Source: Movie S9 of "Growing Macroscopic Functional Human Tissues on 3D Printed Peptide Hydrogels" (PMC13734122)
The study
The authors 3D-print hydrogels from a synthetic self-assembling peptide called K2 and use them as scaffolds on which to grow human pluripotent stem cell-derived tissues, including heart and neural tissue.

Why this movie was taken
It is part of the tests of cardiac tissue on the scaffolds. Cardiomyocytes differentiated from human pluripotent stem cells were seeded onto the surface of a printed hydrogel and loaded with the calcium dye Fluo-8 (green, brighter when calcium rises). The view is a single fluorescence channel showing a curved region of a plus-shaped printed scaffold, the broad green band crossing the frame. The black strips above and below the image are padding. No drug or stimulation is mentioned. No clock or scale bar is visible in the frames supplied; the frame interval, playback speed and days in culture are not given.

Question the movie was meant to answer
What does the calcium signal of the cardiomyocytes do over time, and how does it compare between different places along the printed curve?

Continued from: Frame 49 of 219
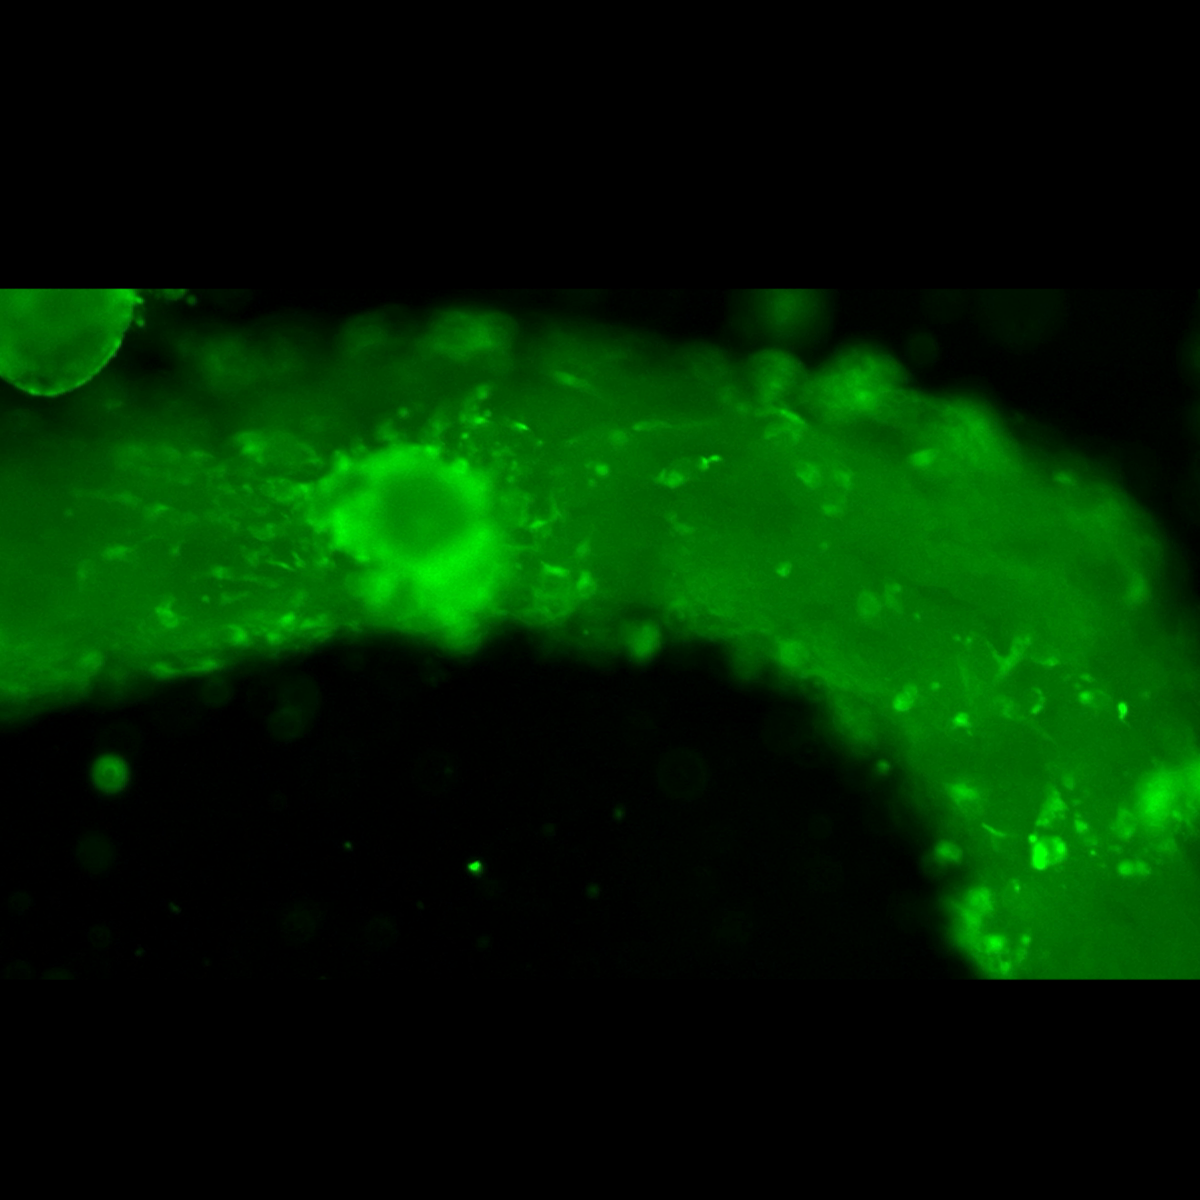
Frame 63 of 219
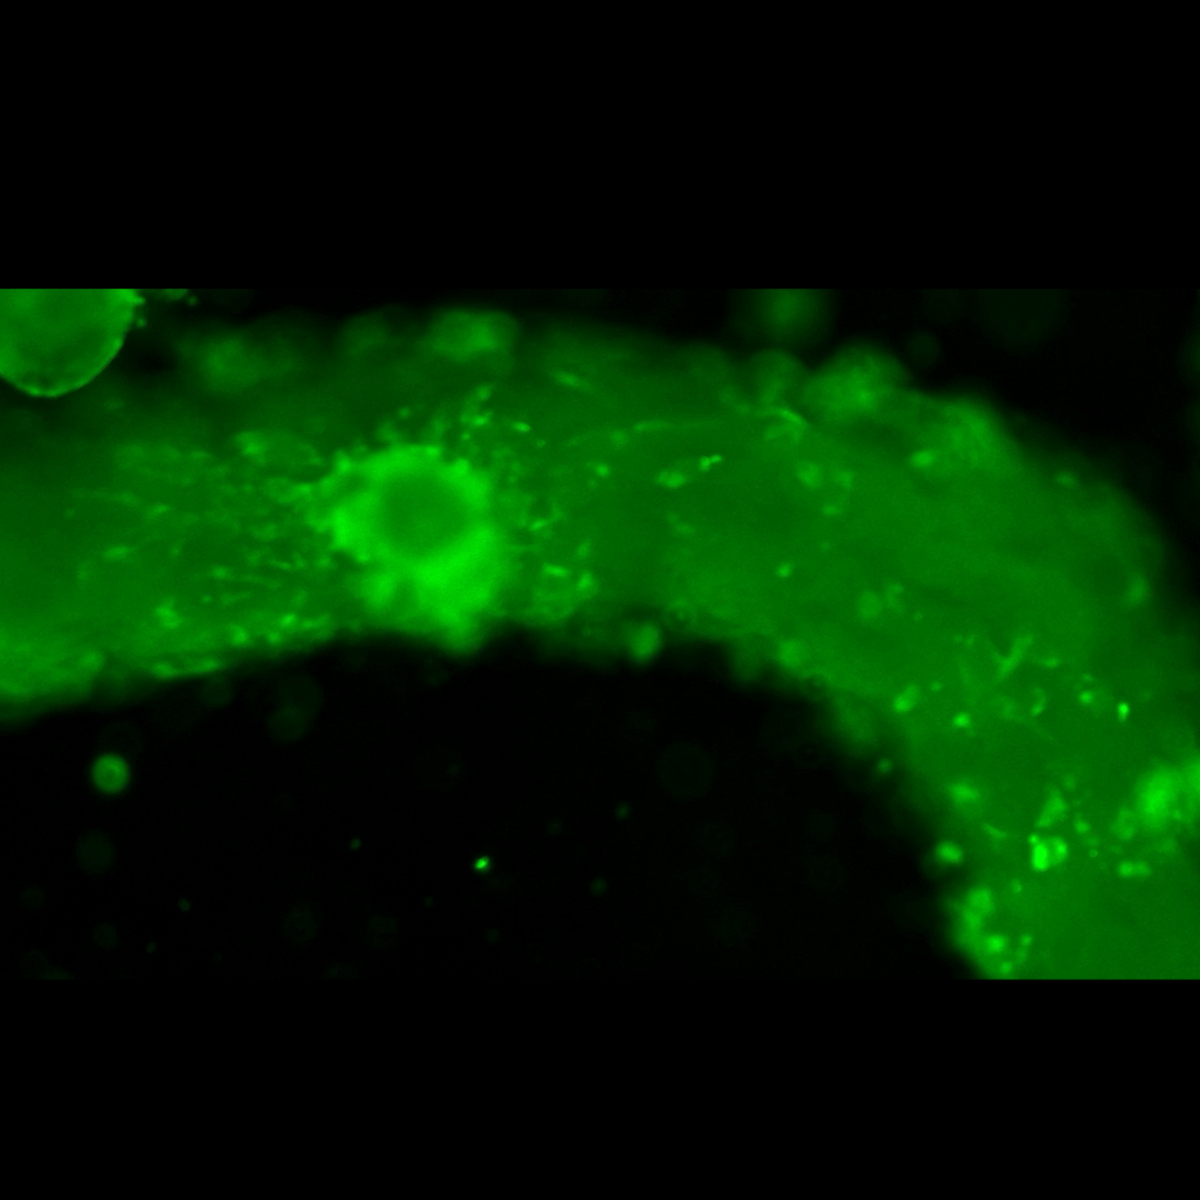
Cardiomyocytes in the far arm have now completed their second rise, again after the bend. The outer mounds near the cluster had started by frame 49; the layer along the inner edge and the farthest outer mound follow at frame 53, when the outer rim of the bend is at its peak and the lead mound nearly so. The repeated order, with the nearer part of the arm ahead of the farther part, strengthens the case for excitation passing between gap-junction-coupled cells, or for a faster bend pacemaker entraining the arm. Two independent groups with similar rates remain possible. The arm's interval, about 47 frames on a refresh of three to four frames, is compatible with the bend's 44, as shared pacing would predict.

The bend then clears calcium: its diffuse Fluo-8 signal falls gradually to frame 63, repeating the slow recovery of the first cycle. The arm remains more elevated, as expected from its later start. The mound that fired by itself also loses most of its signal, completing a separate transient out of phase with its neighbour. Some fine processes soften in focus, perhaps through contraction, but the shift is too small to separate from focus change. The ring-like cluster still shows no clear transient, so its role in carrying excitation is unresolved.

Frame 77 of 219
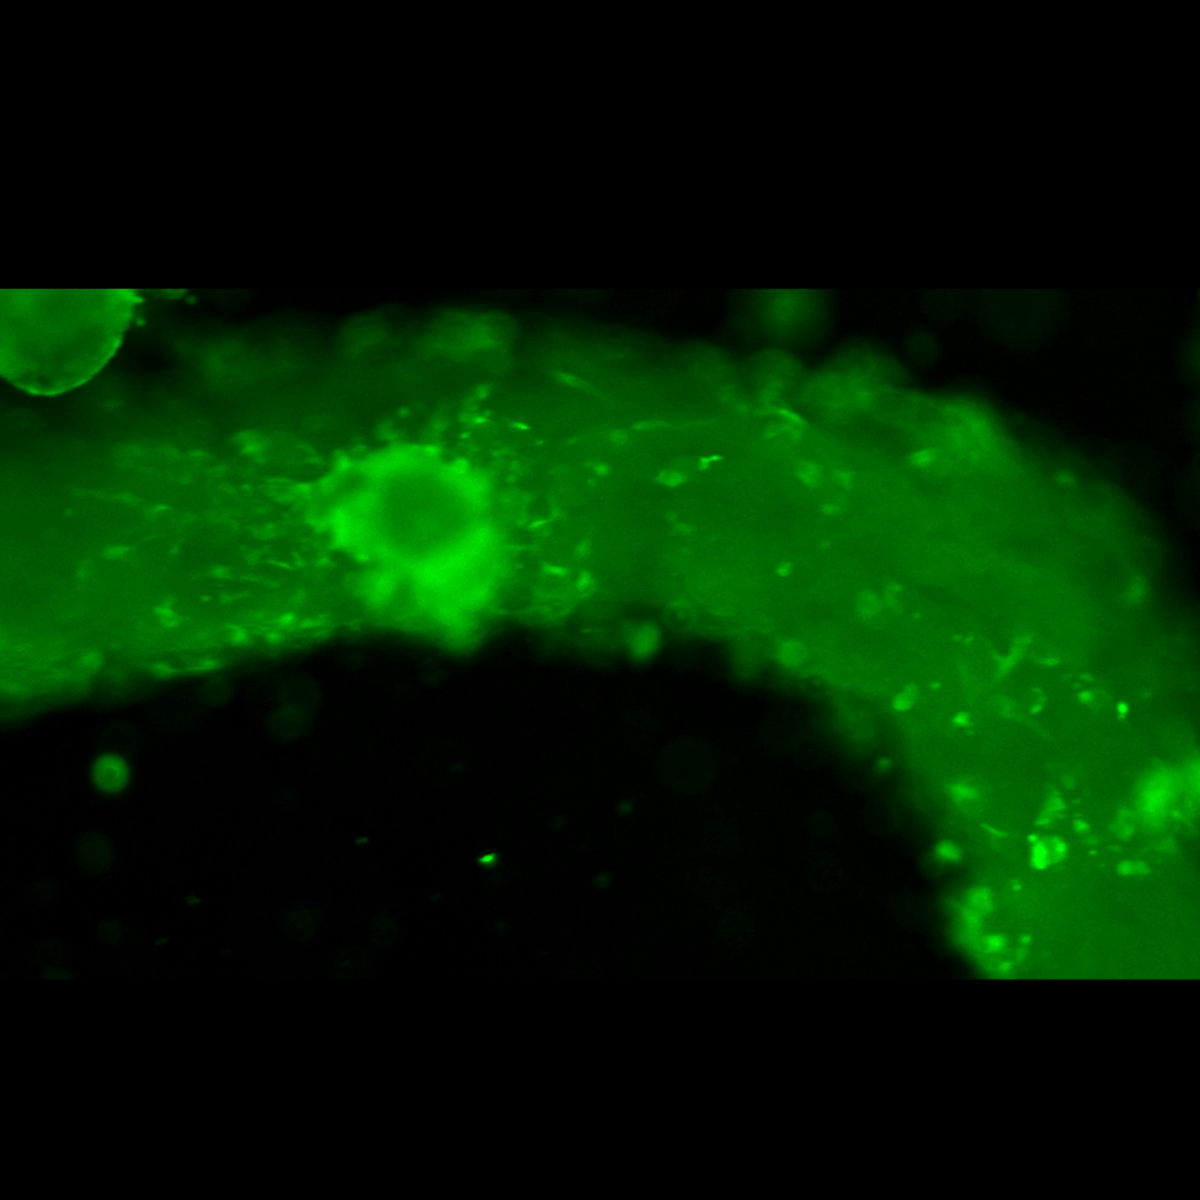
Cardiomyocytes in the far arm are now clearing calcium from their second transient. Their Fluo-8 signal falls gradually between frames 63 and 77, both in the layer along the inner edge and in the outer mounds near the cluster. The bend shows a smaller further fade, as expected if it fired first and has already done most of its recovery. Both regions have thus repeated the fast rise and slow fall, consistent with repeated release and reuptake of stored calcium. No third rise has begun, so the regularity of the rhythm is still untested.

Thin processes beside the cluster and the branched cell on the bend sharpen from about frame 72, while calcium is falling. In the first cycle similar sharpening came sooner after the rise, which weakens my earlier link to contraction; relaxation or focus drift could explain this one. The cluster still barely changes, which again argues against general bleaching.

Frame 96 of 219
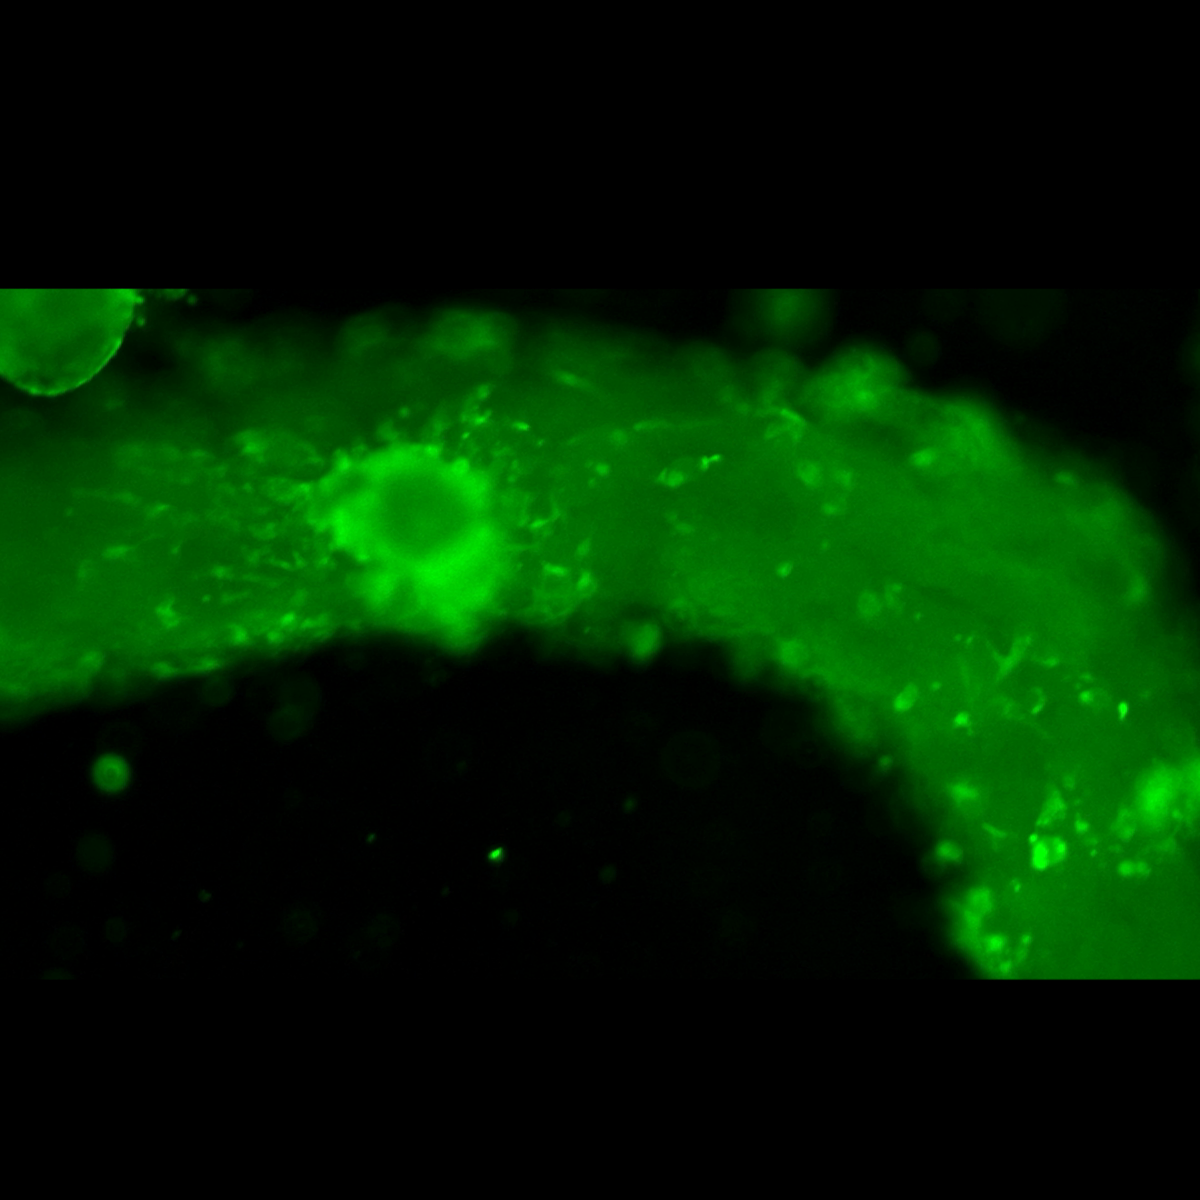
Cardiomyocytes on the bend have fired a third time, the first real test of their rhythm. Their Fluo-8 signal stays low through frame 91. At frame 92 the layer around the outer rim brightens clearly while the lead mound barely responds; by frame 96 the mound has brightened sharply and the layer across the bend is near peak. Embedded small cells and the branched cell stay in place, so another calcium release is more likely than movement.

The two intervals at the rim are about 44 and 45 frames, equal within the refresh of three to four frames, which fits regular spontaneous pacing. The rim, not the mound, has risen first in both the second and third cycles, so the earliest visible site lies farther round the bend; the true pacemaker could also sit outside the view.

The far arm continues clearing calcium until about frame 95. At frame 96 its outer mounds near the ring-like cluster and the patch beside the cluster are about halfway up, while the inner-edge layer farther along is still near rest. The rise is again partway along the curve, as a spreading wave would look. The cluster itself remains steady.

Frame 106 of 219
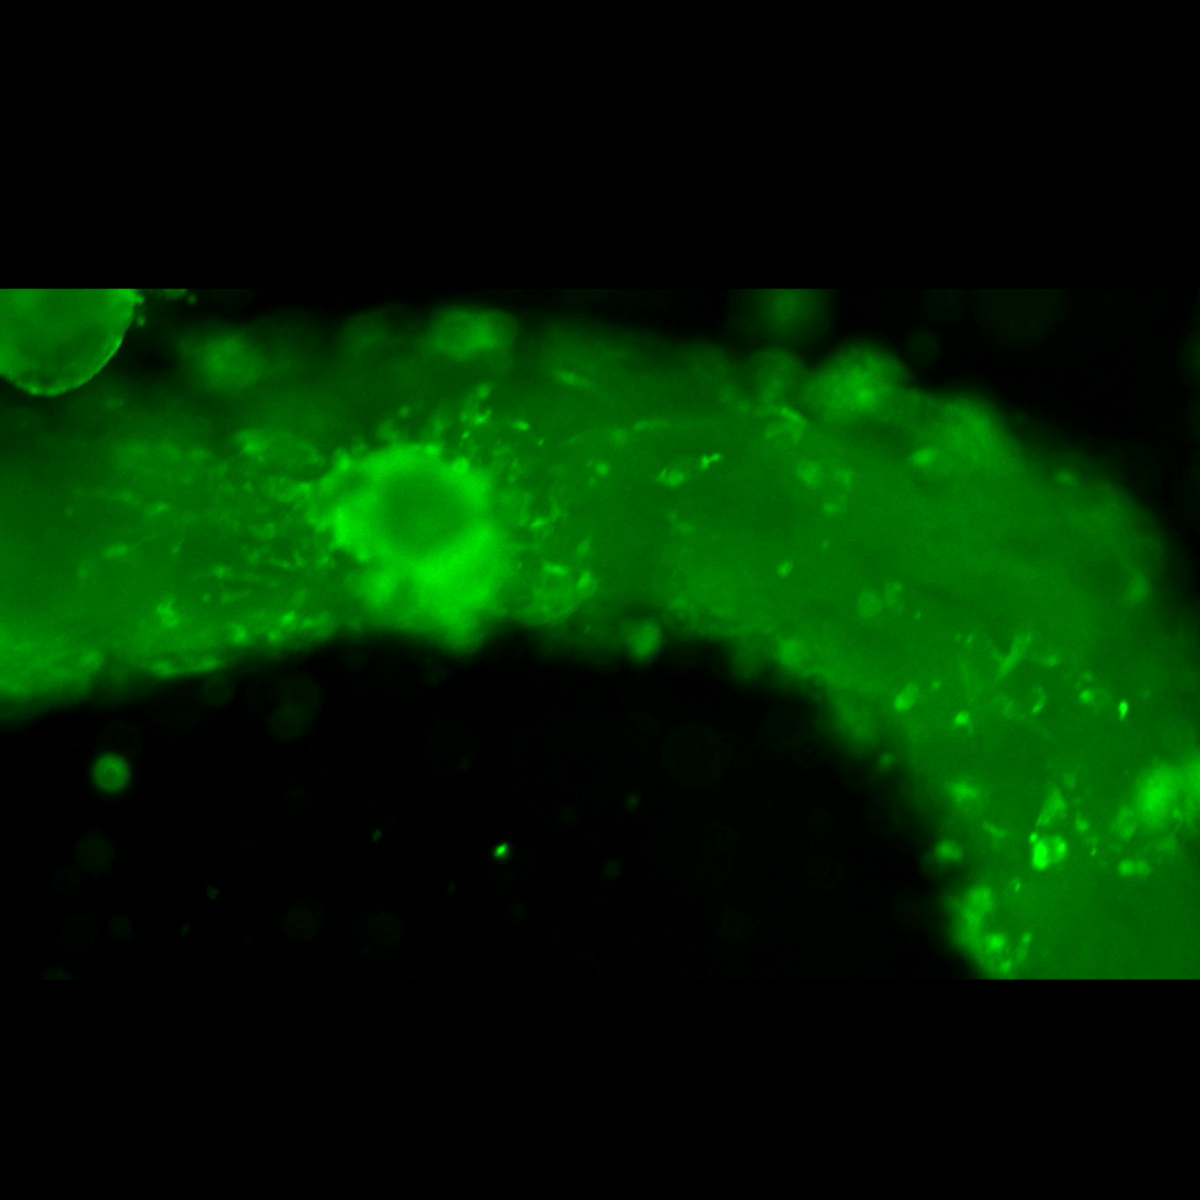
Cardiomyocytes in the far arm have now completed their third rise, again just behind the bend, so the order has held through three cycles. The outer mounds near the cluster, already partway up at frame 96, are strongly bright at frame 98, when the layer along the inner edge and the farthest outer mound make their main step. The far arm trails the outer rim of the bend by about five to six frames, much as in the earlier cycles, and its latest interval of about 45 frames matches the bend's.

Independent pacemakers would probably drift apart, so three matching sequences with a similar lag favour coupling: excitation conducted through gap junctions, or a bend pacemaker entraining the arm. The order within the sequence, rim, then bend, then tissue beside the cluster, then the arm, looks more like a wave travelling along the curve than two groups with nearly equal rates. Cells on both sides of the steady ring-like cluster take part, so the wave can pass around it.

The bend's diffuse Fluo-8 signal is already easing by frame 106, an early sign of calcium clearance, while the arm stays high. Attached cells show no clear shortening.

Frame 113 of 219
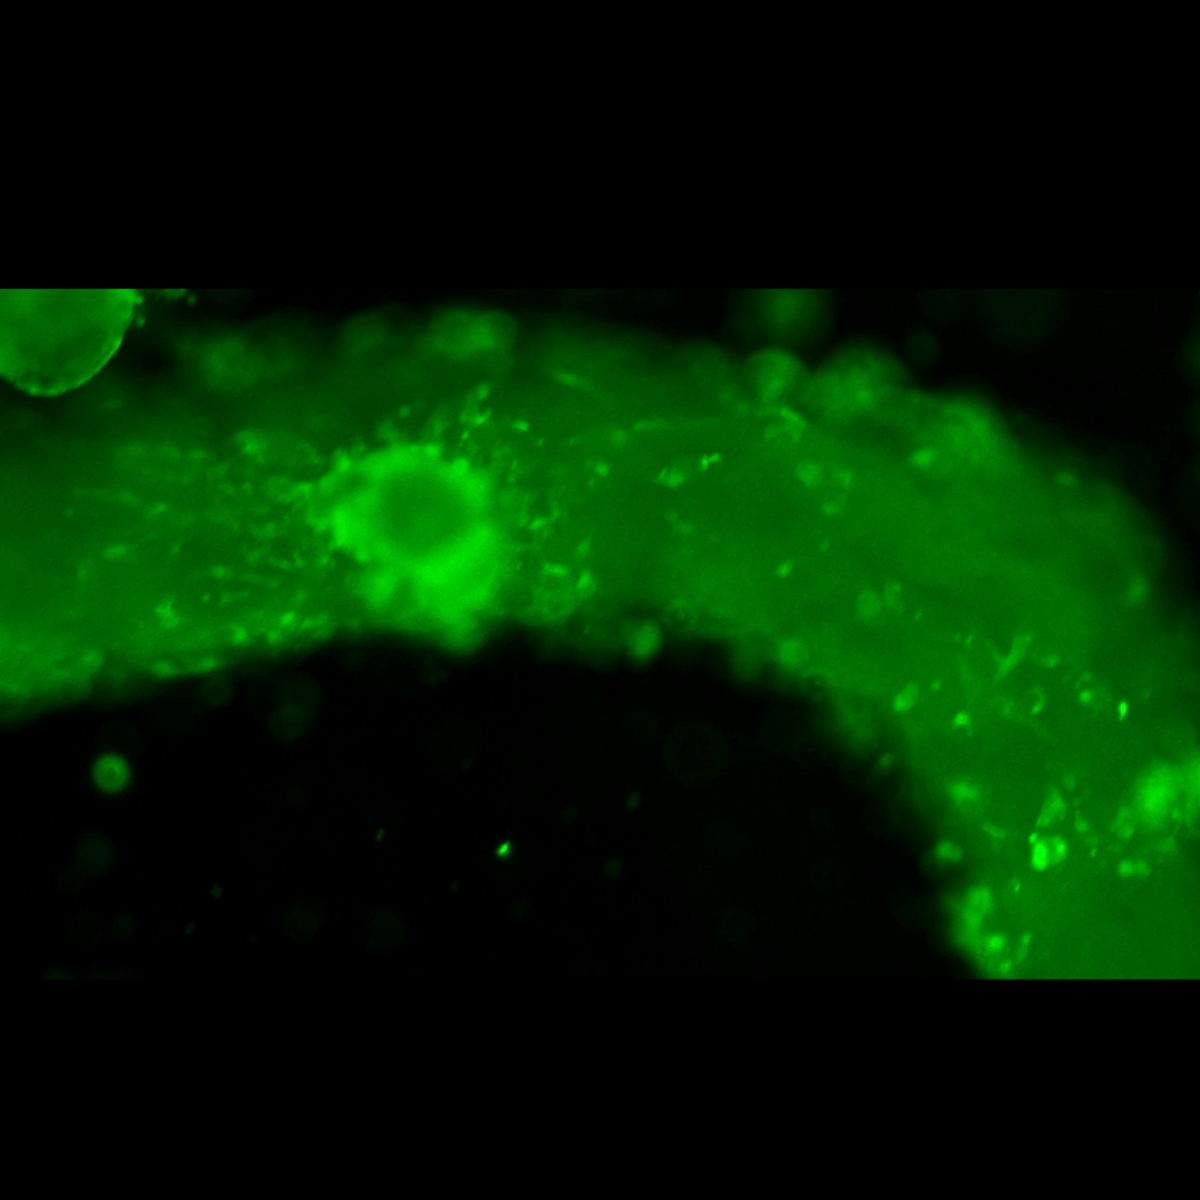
Cardiomyocytes in both regions are now clearing calcium from the third transient, but the small group beside the bend's lead mound is doing the opposite. Fluo-8 fades clearly in the lead mound, more gently across the bend's layer, and also in the far arm's outer mounds and cell layer, repeating the slow recovery of earlier cycles.

The rounded mound touching the lead mound, on the side toward the ring-like cluster, is just starting to rise at frame 106, brighter by frame 111 and still bright at frame 113 while its neighbour dims. That opposite change argues against bleaching or a general focus shift, and fits a second, separate calcium rise in cells that also fired alone near frames 35 to 38. They again fire after the far arm despite sitting next to the lead mound, so distance along the curve does not set the timing everywhere.

Their timing has drifted. The first rise came about 32 to 35 frames after the bend's, this one only about 14, and they produced no rise of their own after the bend's second beat. Their interval is about 71 frames, against about 45 for the bend. That favours a slower local pacemaker with weak or absent gap-junction coupling, although conduction that often fails could look similar.

